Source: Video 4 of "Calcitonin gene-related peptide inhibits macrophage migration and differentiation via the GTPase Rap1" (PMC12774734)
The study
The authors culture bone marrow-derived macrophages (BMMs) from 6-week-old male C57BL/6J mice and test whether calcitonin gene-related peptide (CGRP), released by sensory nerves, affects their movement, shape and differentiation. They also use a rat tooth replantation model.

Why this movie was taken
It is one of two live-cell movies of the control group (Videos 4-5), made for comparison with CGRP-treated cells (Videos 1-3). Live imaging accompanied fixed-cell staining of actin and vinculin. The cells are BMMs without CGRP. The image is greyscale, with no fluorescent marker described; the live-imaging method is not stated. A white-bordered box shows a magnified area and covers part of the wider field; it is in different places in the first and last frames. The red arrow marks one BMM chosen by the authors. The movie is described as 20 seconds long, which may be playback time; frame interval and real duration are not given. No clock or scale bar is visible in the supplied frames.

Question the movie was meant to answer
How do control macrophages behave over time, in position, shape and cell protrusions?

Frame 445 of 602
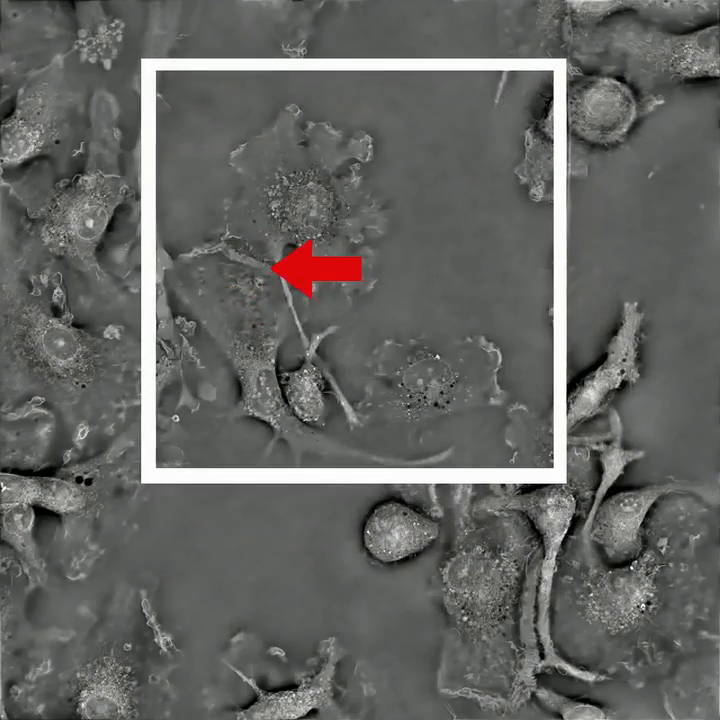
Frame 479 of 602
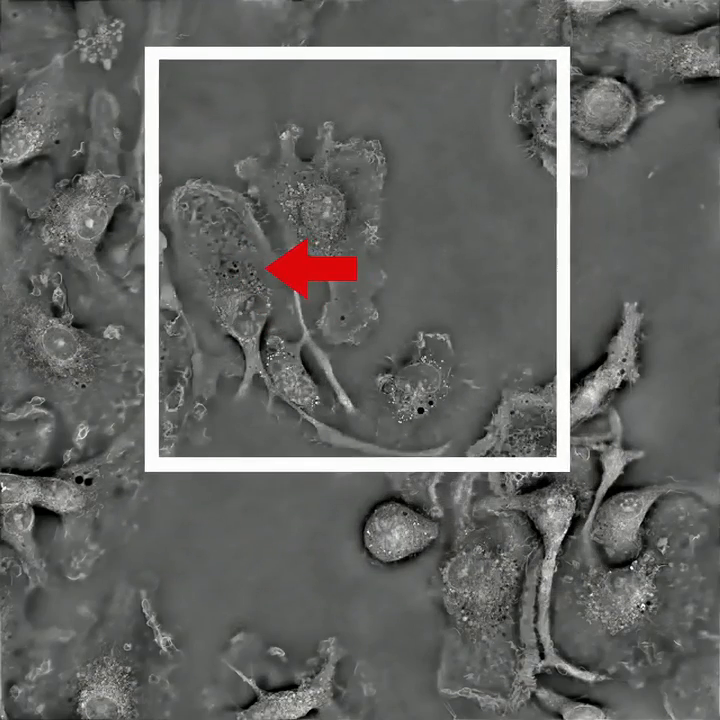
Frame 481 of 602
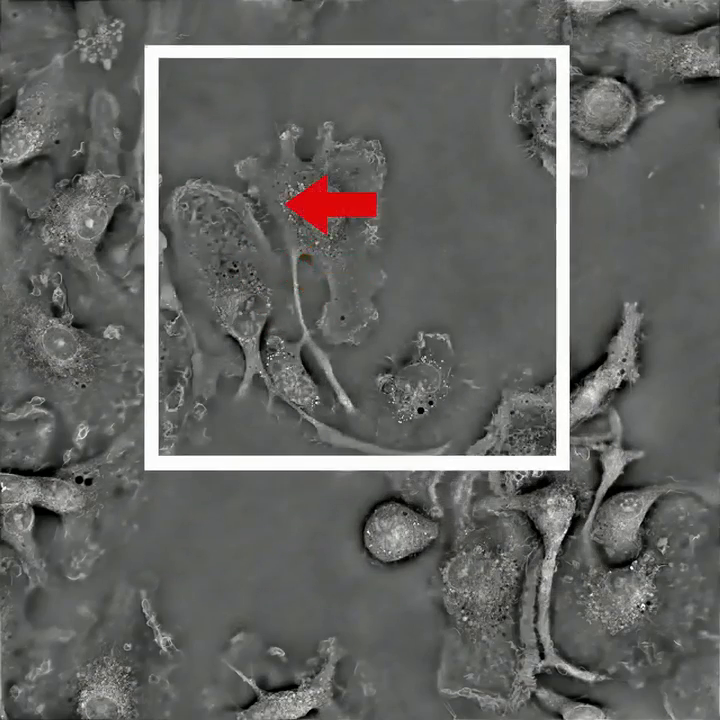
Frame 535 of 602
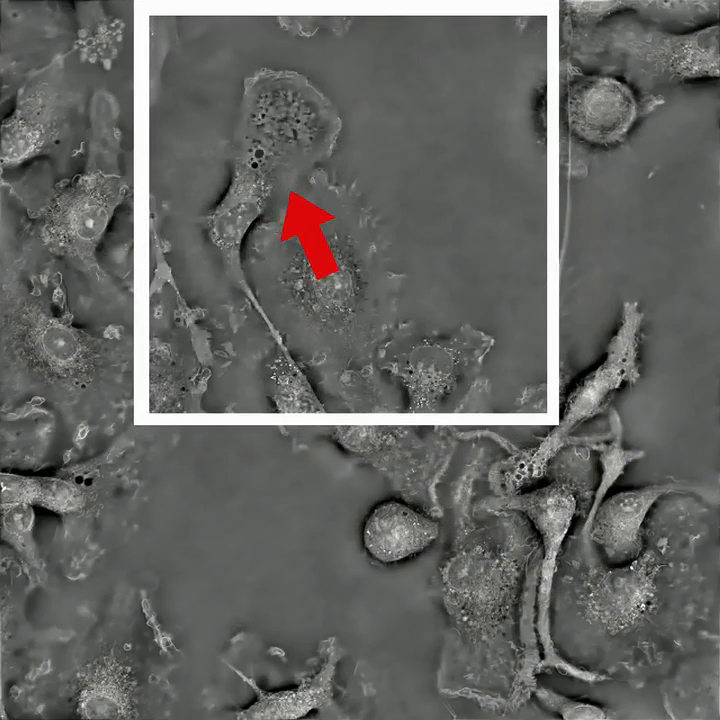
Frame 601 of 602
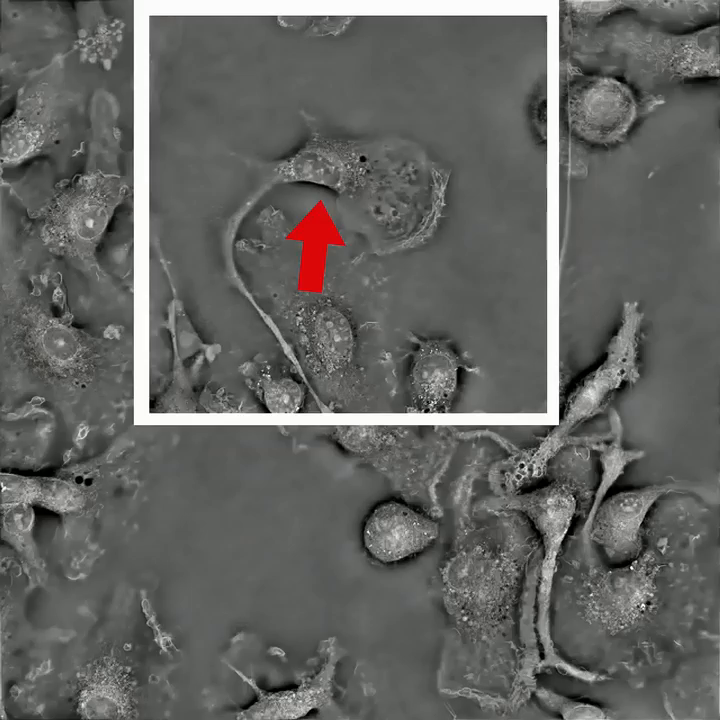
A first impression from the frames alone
The right-angle turn follows the outline of the broad neighbour. Seen: the arrowed cell runs along the broad cell's flank (463-515), then swings its front across that cell's far side (549-601). Its tail curves around the same cell. Earlier its lamella spread around the rounded neighbour (355-385) and lay along the lower cell's ridged band (189-331). Inference: what looks like self-generated steering could be boundary following, in which the cell keeps protruding along a neighbour's edge without crossing it. The tail would then record the detour. This competes with the earlier reading of intrinsic sideways ruffling.

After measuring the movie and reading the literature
Two control macrophages curl around broad neighbours
In both untreated-cell movies (2 of 2 marked cells) a macrophage crawls roughly half-way round a broad neighbouring macrophage, staying near its edge with no visible crossing; whether the neighbour causes the turning is untested.

Two tests this idea needs, isolated control cells and a membrane label, cannot be run on these files. What follows is what was seen in two author-selected cells.

The arrowed macrophage does go round its broad neighbour. The film is about 20 still images, each held for about 30 file frames. The white box is an unmagnified window over a frozen surround, and its contents stayed put in all 13 valid comparisons. The stated range holds five independent images; I added one before it.

The arrowed cell climbs the neighbour's left side, rounds its top and comes down toward its right. Its centroid winds 174 degrees about the neighbour, and 4 of 4 turns are toward it. The outlines come within 5-7 pixels in 5 of 6 images. The neighbour slides the other way, which adds to the winding: two cells pass while staying close. In the last image the front has run past the neighbour's visible side.

Video 5, the other control film, repeats it: 155 degrees round a vacuolated broad cell. There the cell is close in 3 of 5 images, starts 40 pixels away, makes one large measured turn toward the neighbour, and later leaves. The CGRP films cannot test the behaviour, because their arrowed cells barely travel.

Across nine steps headings deviate on average 24 degrees from the neighbour's margin, against 45 by chance; two steps miss by more than 40. A simpler measure gives 20 degrees for the partner and 31-48 for unrelated cells. The steps are linked and the partner was picked after seeing the path, so this is suggestive only. Any cell that stays beside another must move roughly along its edge.

The reader's explanation is half supported. Following an edge explains the tangential path, but not why the Video 4 cell turns toward the neighbour with open ground on its right; adhesion, attraction or a tether would have to be added, and none was measured. Intrinsic turning remains possible: random turn signs give equal or greater winding in 1 of 16 cases in Video 4 and 4 of 8 in Video 5. Vacated ground may contribute in Video 4 but hardly in Video 5. The tail is an imperfect witness, since in Video 5 the neighbour spread out to meet it.

The parts of the paper examined do not mention this. Walk-past with a rotation-like phase is known from collision models. What remains is a modest new instance in two cultured macrophages.

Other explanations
1. Intrinsic one-sided turning that happens beside a neighbour (about 25%). FOR: 4 of 4 turns in Video 4 share one sign; random turn signs give equal or greater winding in 1 of 16 sequences (Video 4) and 4 of 8 (Video 5). AGAINST: seen in 2 of 2 control cells, and the lamella conformed to other neighbours earlier. Untested without isolated cells.
2. Steering by ground the neighbour vacated, or its residue (about 10%). FOR: 35-77% overlap with earlier neighbour ground in the last three Video 4 steps. AGAINST: 0-16% per step in Video 5.
3. Repulsion by, or confinement between, other cells (about 12%). FOR: in Video 5 another cell lies on the right, so open ground was available in only 1 of 2 movies; in Video 4 a cell edge lies about 40 px above the front in the image from 513. AGAINST: open ground on the right in Video 4, and repulsion does not predict hugging.
4. Artefact of the moving box or drift (under 3%). Zero content shift in all 13 valid comparisons; drift cannot produce relative winding between two cells.

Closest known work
Nearest opened: PMC5161303, a model of two-cell collisions on adhesive stripes with outcomes reversal, sticking, walk-past and chaining; walk-past starts with motion resembling rotation of cell pairs. Same: two cells pass with opposed fronts and a rotation-like phase. Left as new: only that two cultured BMMs, on unpatterned substrate, wind 155-174 deg round a broad neighbour.
PMC6589087 (opened, one passage): border formation or repulsion between unlike cell types; differs in being heterotypic.
PMC6221100 (opened, one passage): osteoclast fusion time-lapse; nothing on circling in that passage.
Not opened, abstracts only: PMC10499897, immune-like cells circumvent obstacles through Snx33; PMC4398973, Drosophila hemocytes repel on collision; PMC3773336, contact inhibition assay naming macrophage dispersion.
Nine searches of titles and abstracts found no report of cultured BMMs winding round a neighbour; this is weak evidence of absence.

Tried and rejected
Box-motion and magnification artefact: rejected. Vacated ground as sole guide: weakened by Video 5. Sign-flip randomisation: does not exclude chance (1 of 16 and 4 of 8). Local-texture test of the neighbour's thin margin: supports reach in the images from 513 and 543, inconclusive in the last, because of faint lamella and halos. CGRP movies as comparison: not usable. Not run: isolated control cells (none seen), membrane overlap (no label), speed and distance (no clock or scale), repeat outlining by a second observer, winding with the neighbour held fixed.

